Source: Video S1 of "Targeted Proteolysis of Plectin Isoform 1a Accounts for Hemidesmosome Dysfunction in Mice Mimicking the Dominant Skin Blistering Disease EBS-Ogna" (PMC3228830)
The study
The authors made mice with the plectin mutation of the human skin-blistering disease EBS-Ogna, and study the skin, cultured keratinocytes and purified plectin fragments. Plectin links keratin filaments to hemidesmosomes, which anchor basal keratinocytes to the tissue beneath.

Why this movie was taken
It is the wild-type P1a example in a single-cell migration test; other cells received Ogna-mutant P1a or GFP alone. Immortalized (p53-deficient) Plec+/+ mouse keratinocytes were transiently transfected with full-length wild-type P1a fused to GFP. Single panel, phase contrast, 10x objective, medium with 0.3 mM calcium. GFP was imaged only at the first time point and is shown at the start. Arrows: strongly expressing cells used for tracking; arrowhead 1: not fully spread; arrowhead 4: weak expression (both excluded). Recording began 6 h after plating, one frame per 10 min, stated as 12 h (a figure legend says 20 h); the file has about 45 distinct frames, so its exact span is unsure. No clock or scale bar is visible in the frames seen.

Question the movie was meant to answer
How do individual keratinocytes expressing wild-type P1a move over time?

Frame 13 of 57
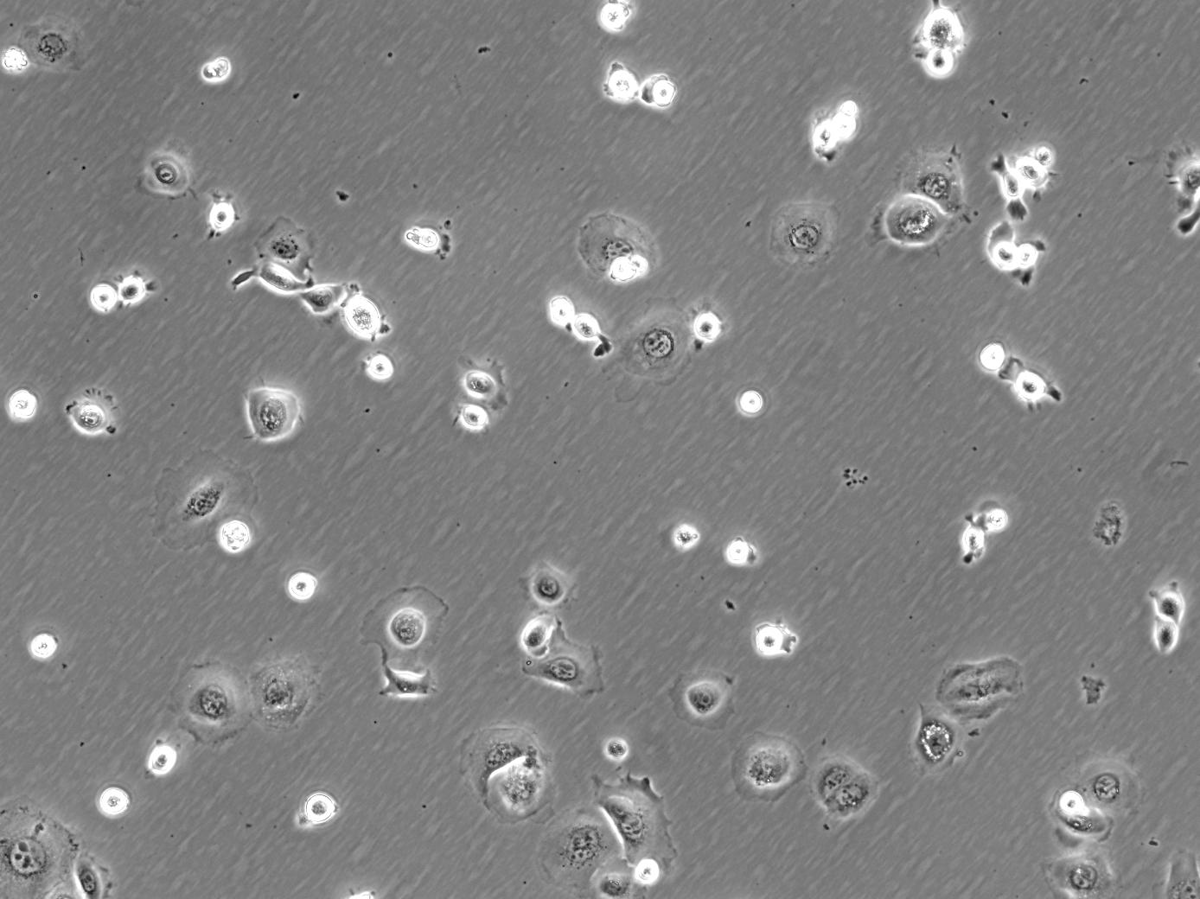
These mouse keratinocytes are being tested for how firmly their keratin-linked adhesions hold them while they crawl. Plectin 1a ties keratin filaments to integrin α6β4. Keratinocytes in culture build hemidesmosome-like complexes rather than true hemidesmosomes [PMC4452579], and P1a-keratin anchorage is thought to damp the actomyosin force that drives crawling [PMC8391331]. These cells also keep their own plectin, so the test adds protein rather than restoring a missing one.

The GFP image held at the start marks three strongly expressing cells for tracking: a flat host carrying a compact cell at its margin (the arrowed host), a flat cell lying alone (the lone arrowed cell), and one beside a flat cell with two nuclei. All three are nearly radial, with no clear front. P1a-GFP leaves a sharp gap in the host where the compact cell sits, so that neighbour indents its margin. The small concave cell is arrowhead 1, strongly labelled but poorly spread; its neighbour with a one-sided lamella, suggesting polarity, shows no detectable GFP.

The culture is sparse. Most other cells are unlabelled; many are rounded and phase-bright, some with stubby protrusions, and are probably weakly attached, dividing or dying. Pairs and a short chain touch, but no sheet has formed, so many cells have space to migrate.

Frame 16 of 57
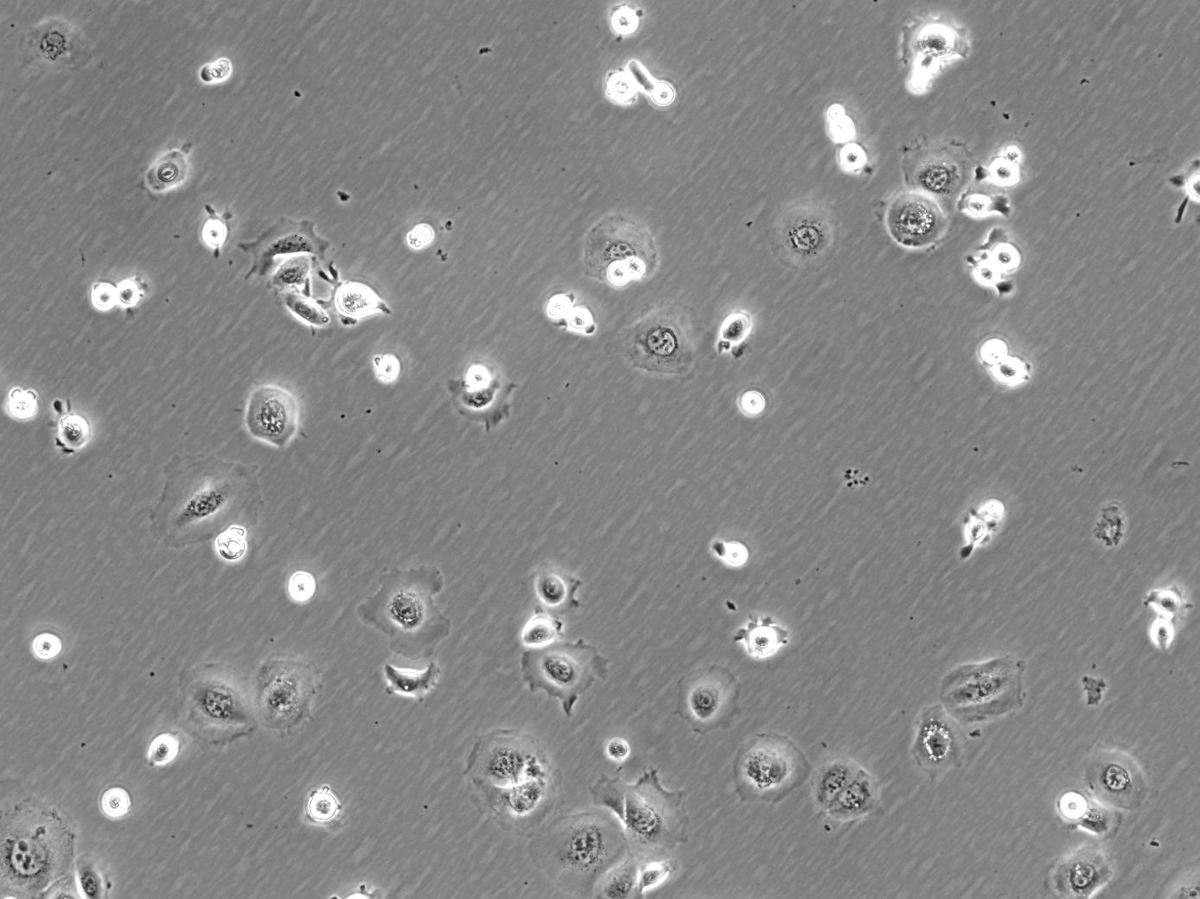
The keratinocytes are separating into two behaviours: radial cells reshape their margins but stay put, while compact, poorly spread cells keep extending and withdrawing protrusions. Over about 30 min (at 10 min per frame), the visible nuclei of the arrowed P1a-GFP cells keep almost the same place, but so do those of unlabelled radial cells, as expected if adhesion around the whole margin balances traction. The compact cell beside one unlabelled radial cell first elongates, then puts out two separate protrusions, and finally draws in again slightly farther from its neighbour. Such short-lived protrusions probably fail to build contacts that last, so this cell gains little net distance. This activity argues against mitosis or death for many of the protruding phase-bright cells.

The unlabelled cell with the one-sided lamella does move: within the first 10 min it flattens, releases its tether to the concave neighbour and shifts its nucleus away by about half a nuclear width. Its lamella then extends all around it, so the earlier polarity did not last. The short chain breaks and regroups into a compact cluster, showing that its contacts are labile.

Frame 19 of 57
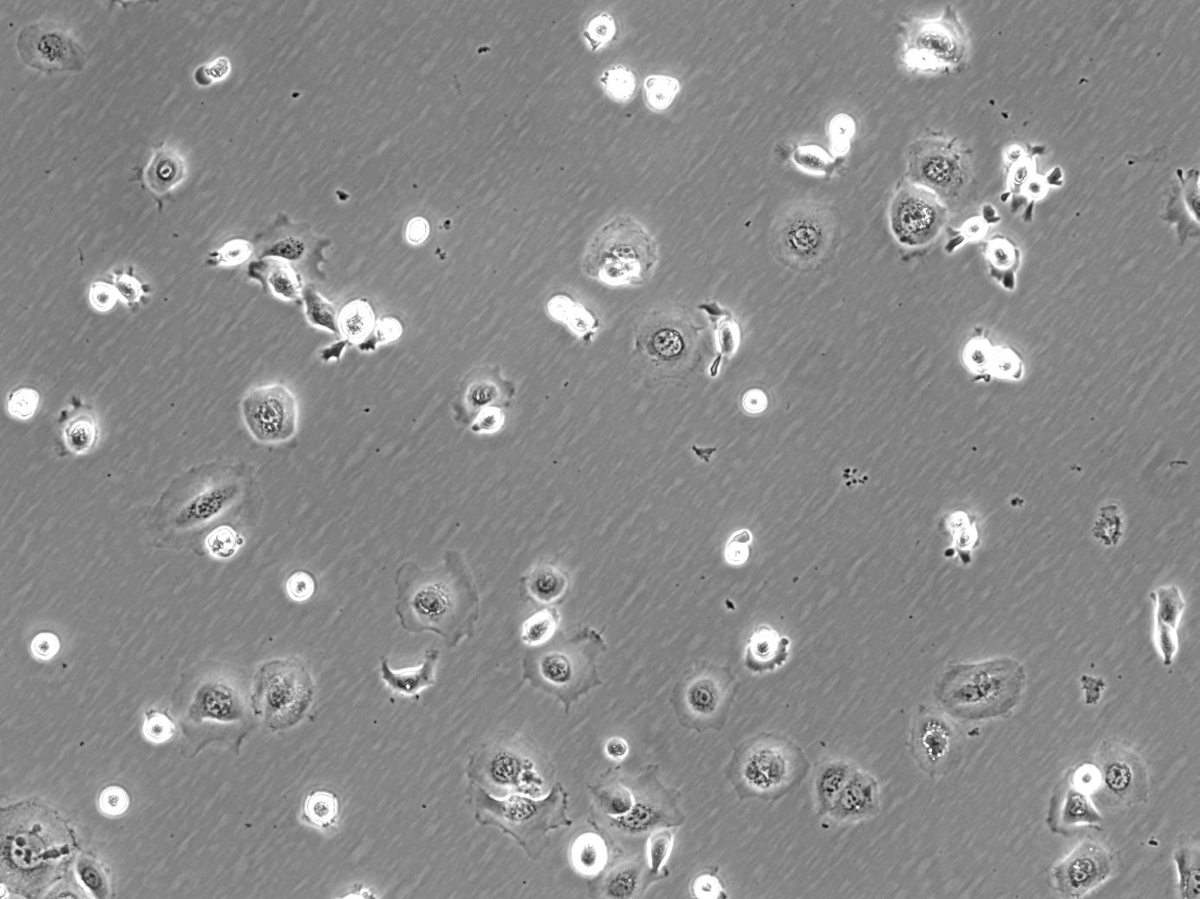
Some of the compact keratinocytes are now gaining footholds. In the small group next to the two touching flat cells, protrusions extend and shorten within 10–20 min, then two members pull apart. Another compact cell stretches into a spindle with fan-like ends while still touching its round partner, so its adhesions probably now resist contraction. The compact cell beside the unlabelled radial cell shows no lasting gain: it protrudes, rounds up, then stretches along that neighbour's margin.

The cell that had lost its one-sided lamella repolarizes. Its nucleus shifts sideways by nearly one nuclear width, mostly in one 10-min step, and only slightly farther from the concave neighbour. This suggests older contacts were released as a new front advanced to one side. The arrowed P1a-GFP cells and the unlabelled radial cells remain in place.

In a lower group, a flat cell rounds up within about 20 min, probably entering mitosis, although detachment or death is possible. Without division or re-spreading, its fate is open.

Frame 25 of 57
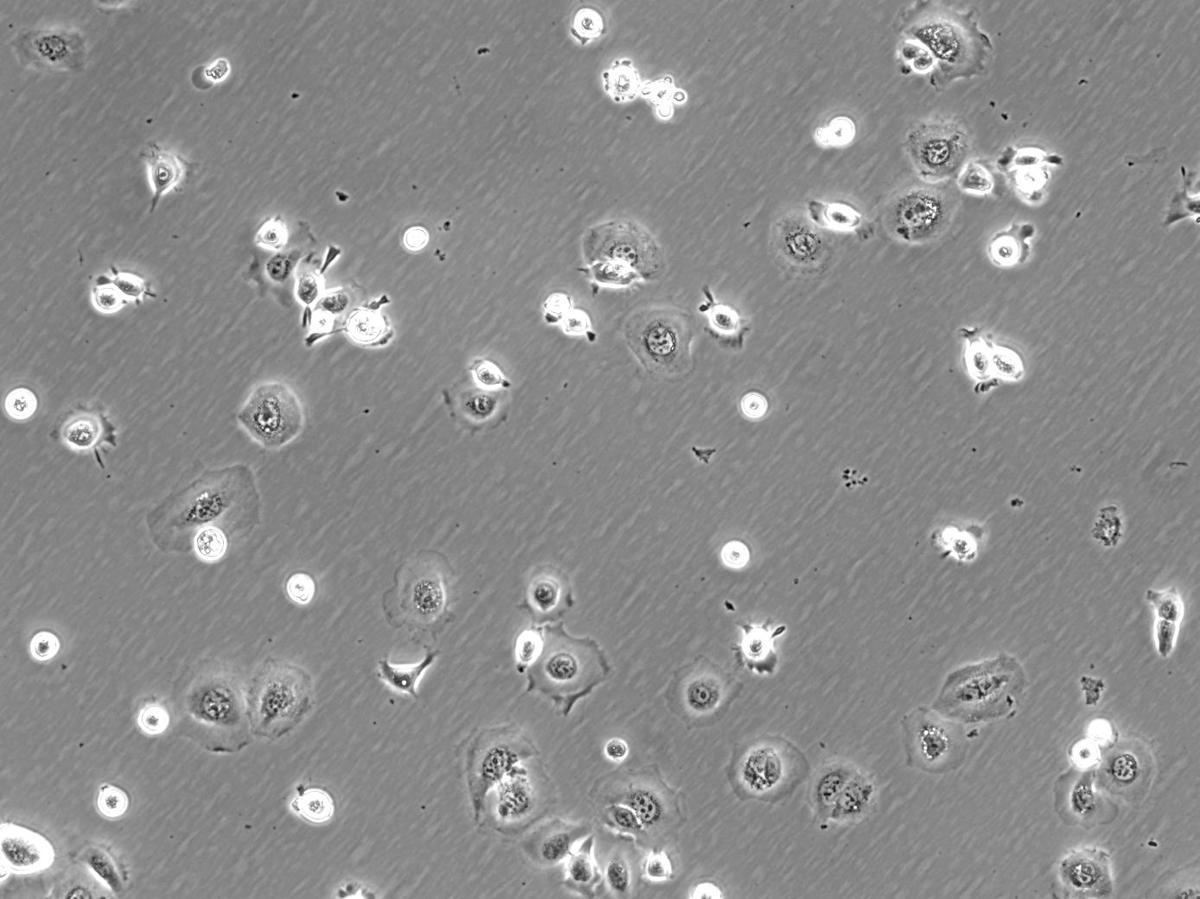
The rounded keratinocyte in the lower group was in mitosis: it stays round for about 40 min, becomes two touching rounded cells, and within another 20 min the group contains extra, re-spread cells. Adhesion is therefore being dismantled and rebuilt by division as well as by crawling. A large flat cell at the culture's lower left edge has now rounded within 10 min, probably also entering mitosis.

The spindle-shaped cell leaves its round partner, reaches the lone arrowed P1a-GFP cell, overlaps its margin, then stretches away toward the next flat cell. Another compact cell likewise rides onto an unlabelled radial neighbour and backs off. Both hosts hardly shift, so broad anchorage outlasts these brief contacts with or without detectable P1a-GFP.

The repolarized cell gains little further ground; its lamella briefly reaches back to the concave neighbour, so its earlier step did not become persistent migration. One of two rounded, P1a-GFP-positive but untracked cells near the top edge has broken into bleb-like spheres; reversible blebbing or apoptosis could explain it.

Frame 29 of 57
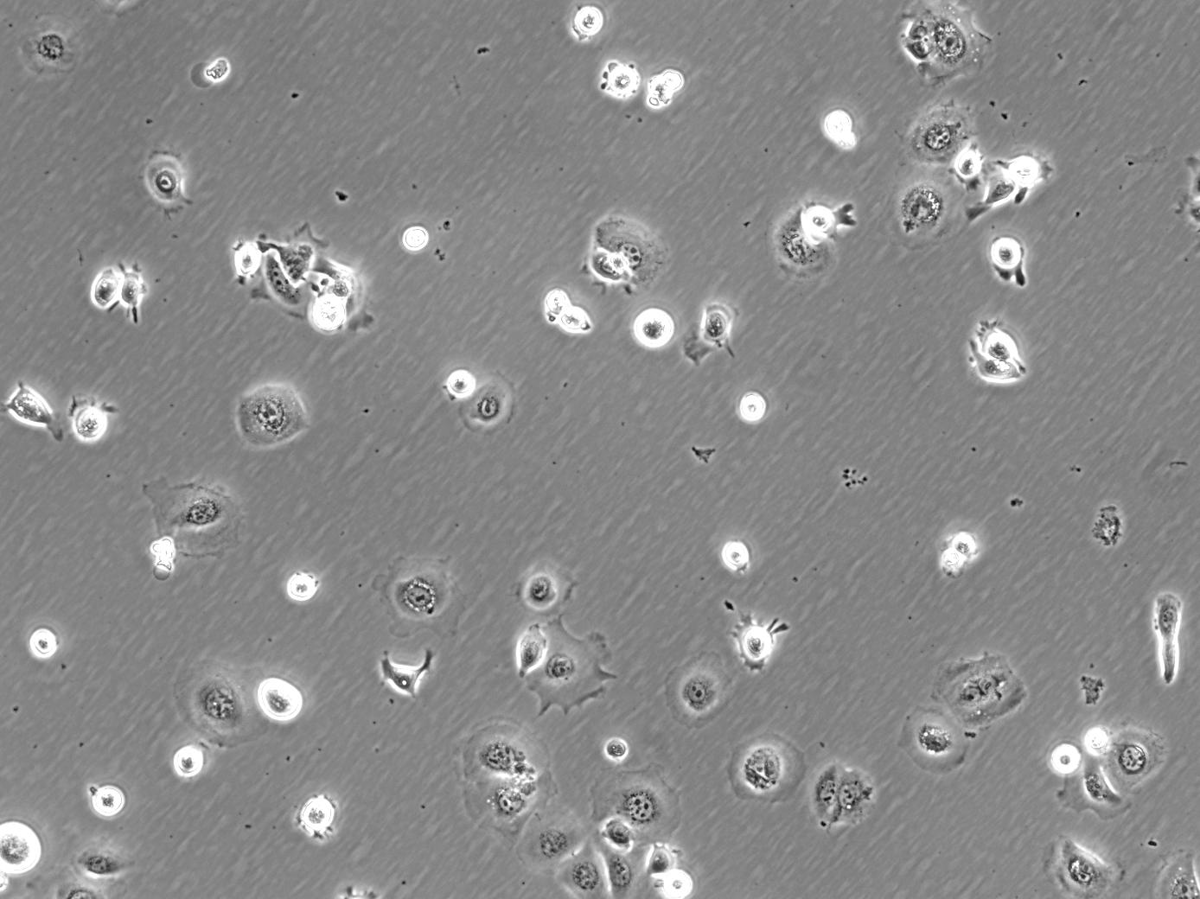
Even the broadly anchored keratinocytes can dismantle their adhesions quickly. An unlabelled, nearly radial cell narrows and becomes a sphere within about 20 min, and one member of a touching flat pair near the concave cell rounds up within roughly 10 min. Mitotic entry is likely, since a cell that rounded this way earlier divided, but neither has divided yet. The large rounded cell at the culture edge remains undivided after about 40 min. In other cells, CDK1 phosphorylates plectin at mitosis and weakens its filament binding, so the keratin link may loosen too.

The lone arrowed P1a-GFP cell stays spread while the returning compact cell rides over its margin, and its nucleus shifts only slightly away from that contact. The repolarized cell sends its lamella toward the concave neighbour, then to the side, then becomes nearly radial again. Its nucleus hardly advances, so this front is not stable enough for directed travel.

The round cell on a broad flat host blebs from about 20 min into the interval and ends at the host's margin, probably dying. A pointed, isolated cell returns to the flattened disc it formed earlier, so its spreading fluctuates rather than growing steadily.

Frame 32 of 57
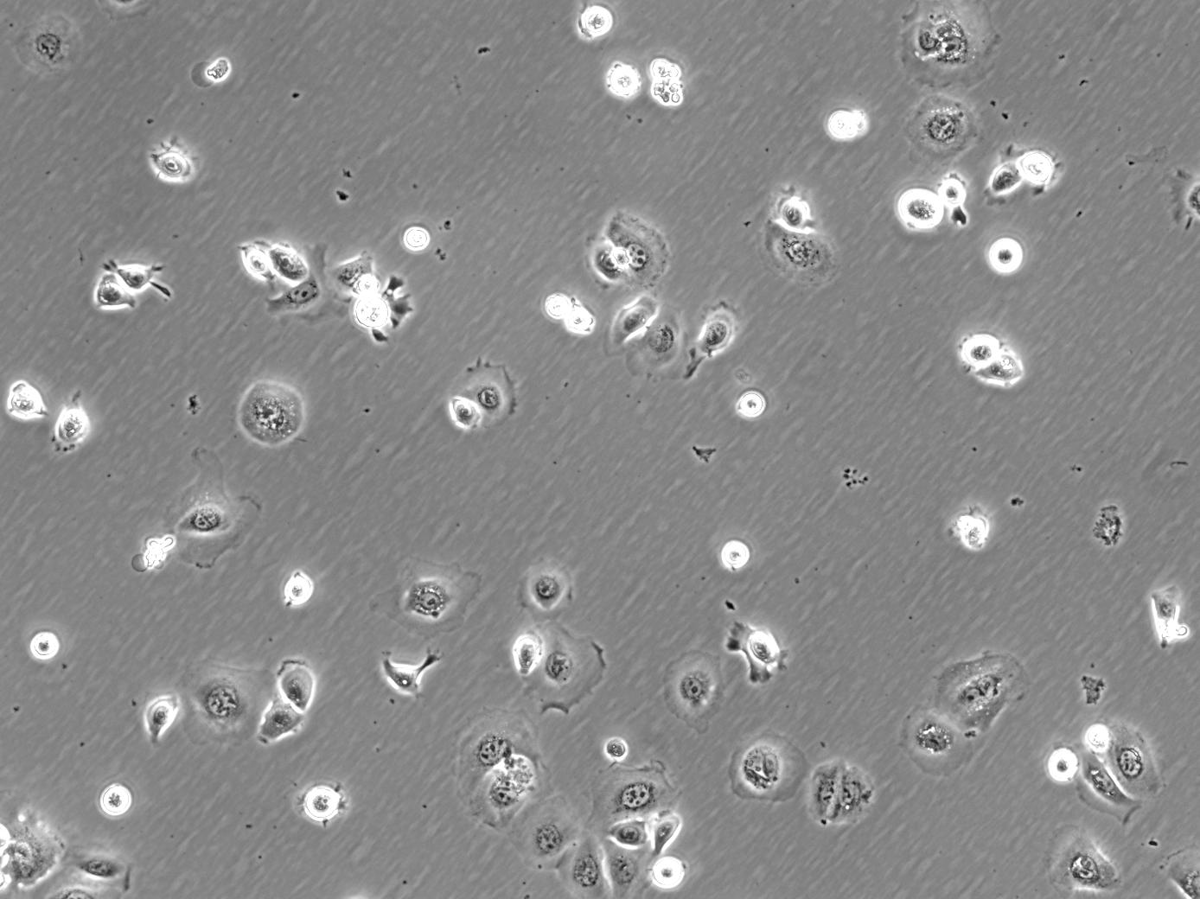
Two of the rounded keratinocytes complete division, confirming the earlier suspicion of mitosis for both. The former radial cell is still a single sphere 10 min into the interval, begins spreading as two daughters by 20 min, and by 30 min they lie flattened side by side. The rounded cell near the concave neighbour cleaves over the same period. Such fast re-spreading suggests that adhesion receptors stay available for reuse, although phase contrast cannot show hemidesmosome-like contacts. Another radial cell now shrinks and rounds within about 20 min, probably entering mitosis.

The large rounded cell at the culture edge instead flattens into a bubbling mass. Failed division, blebbing mitotic exit or death are all possible, since it is partly out of view.

The repolarized cell and the dying cell's host reshape their lamellae, the latter into several lobes, with little nuclear displacement; competing fronts probably cancel. The compact cell gains ground along the lone arrowed P1a-GFP cell, whose margin becomes indented at the contact while its nucleus shifts only slightly away. The chain-derived cluster splits in two.

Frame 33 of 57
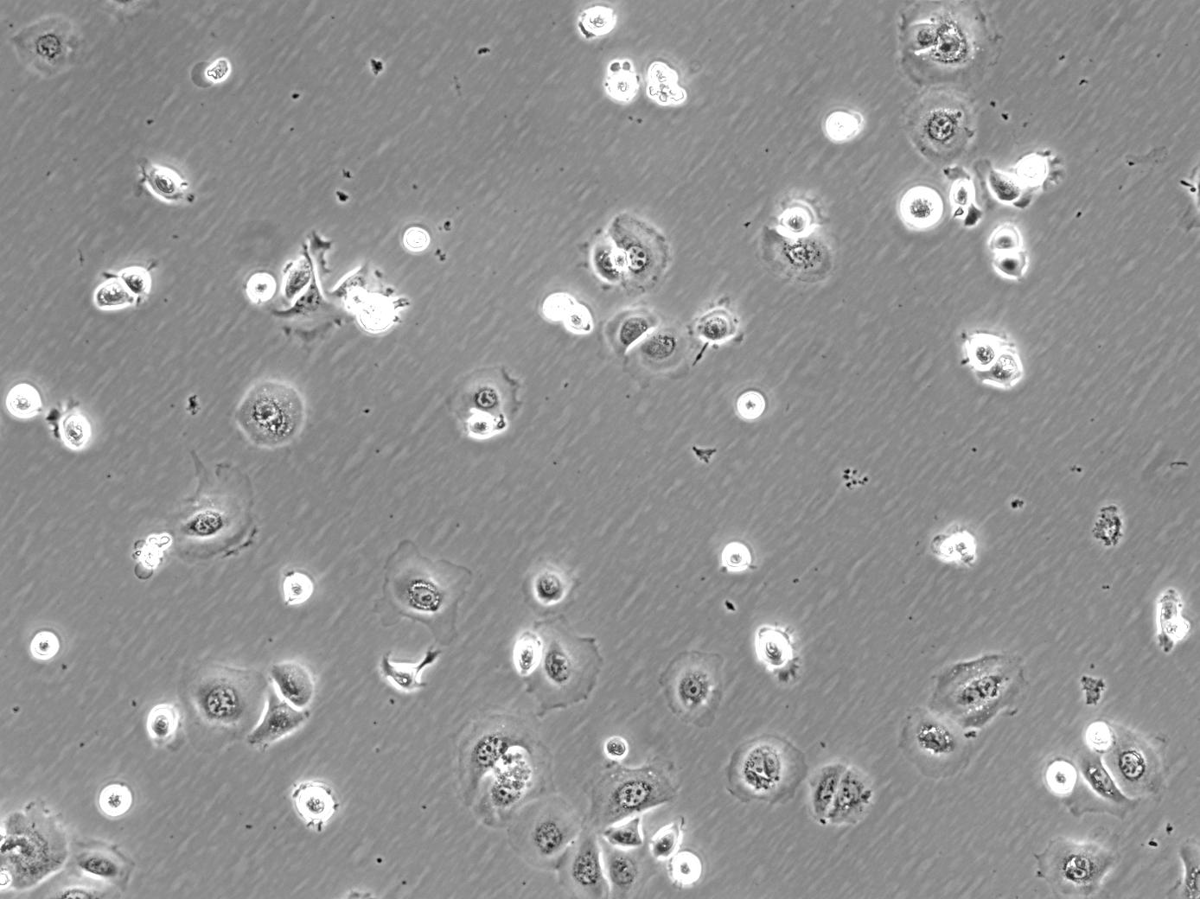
Division, spreading and contact release continue together in these keratinocytes. A round cell near the upper right cleaves within 10 min, leaving two touching, still-compact daughters. The radial cell that had just rounded remains undivided. The bubbling mass at the culture edge loses much of its phase-bright relief and flattens, which makes blebbing mitotic exit or failed division more likely than death, although its nuclei are not resolved.

The three-cell part of the former chain loosens: one compact member separates and becomes a smooth sphere, while a neighbour elongates and a thin process with a splayed end extends beyond the group. The spiky cells of a nearby pair withdraw their long protrusions, so those contacts probably never became firm enough to resist contraction.

The dying cell's host merges its separate lobes into a broader lamella, yet its nucleus barely moves, showing that spreading alone does not produce translocation. A second round cell has begun blebbing, possibly apoptosis.

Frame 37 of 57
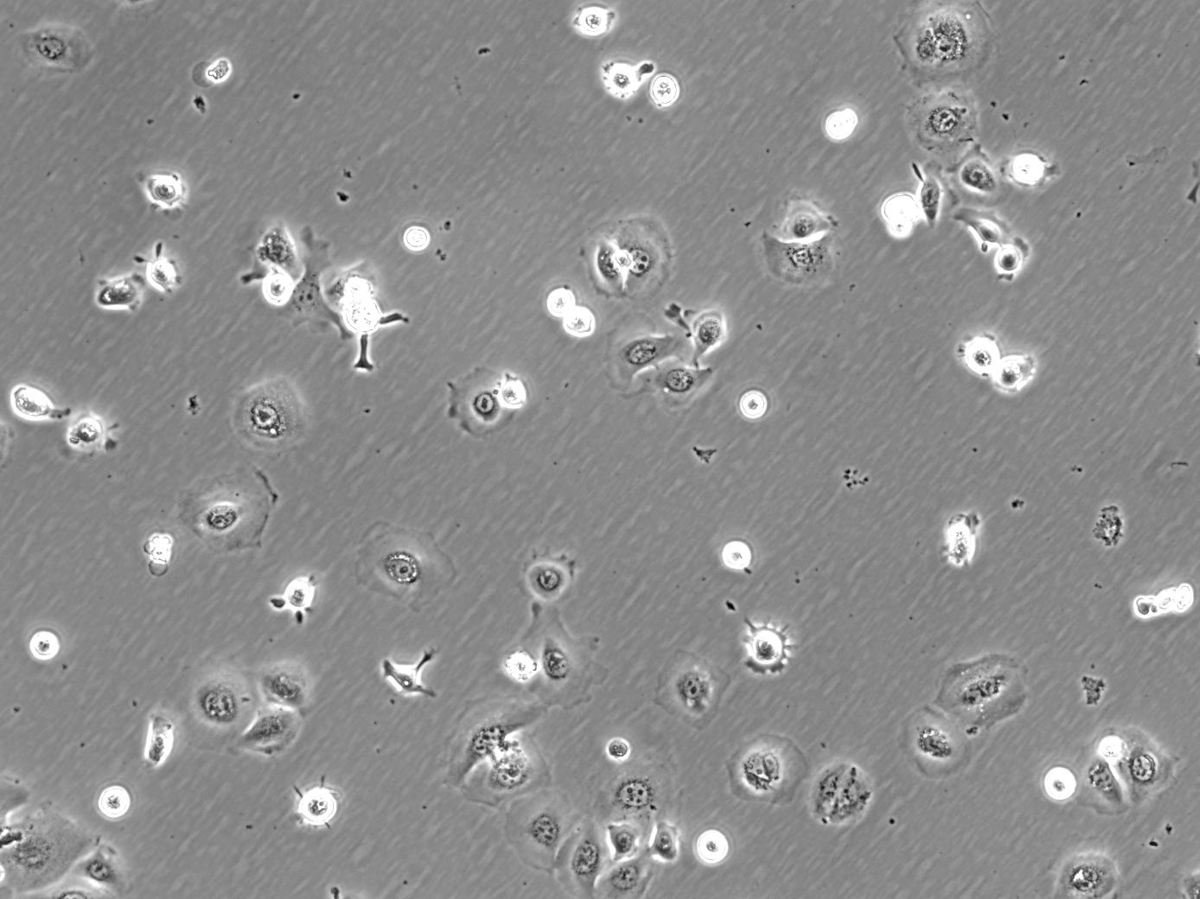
The keratinocytes now show that a broadly flattened cell can still translocate when one side outcompetes the other. The repolarized cell's nucleus shifts steadily away from the concave neighbour for about 20 min, then slows as its margin evens out, a gain of about one nuclear width. Front traction and release of older contacts probably stayed coordinated until the front lost dominance. This cell showed no detectable P1a-GFP at the start. The dying cell's host also drifts slowly away from the blebbing remains, so its merged lamella did yield some displacement, whereas the weakly labelled radial cell between this host and the former chain stays in place.

Among the arrowed P1a-GFP cells, the lone one is no longer alone: the compact cell flattens against it along a sharp curved border, while its own nucleus barely moves. Another compact cell crawls around its flat host's margin without moving the host's nucleus. In the former chain, the smooth sphere rejoins its neighbours while another compact cell extends two splay-ended processes, probably probing for footholds.

The two daughters near the concave cell flatten further. Of the two rounded, P1a-GFP-positive cells near the top edge, one smooths and the other extends a protrusion, yet neither spreads, so their viability is uncertain.

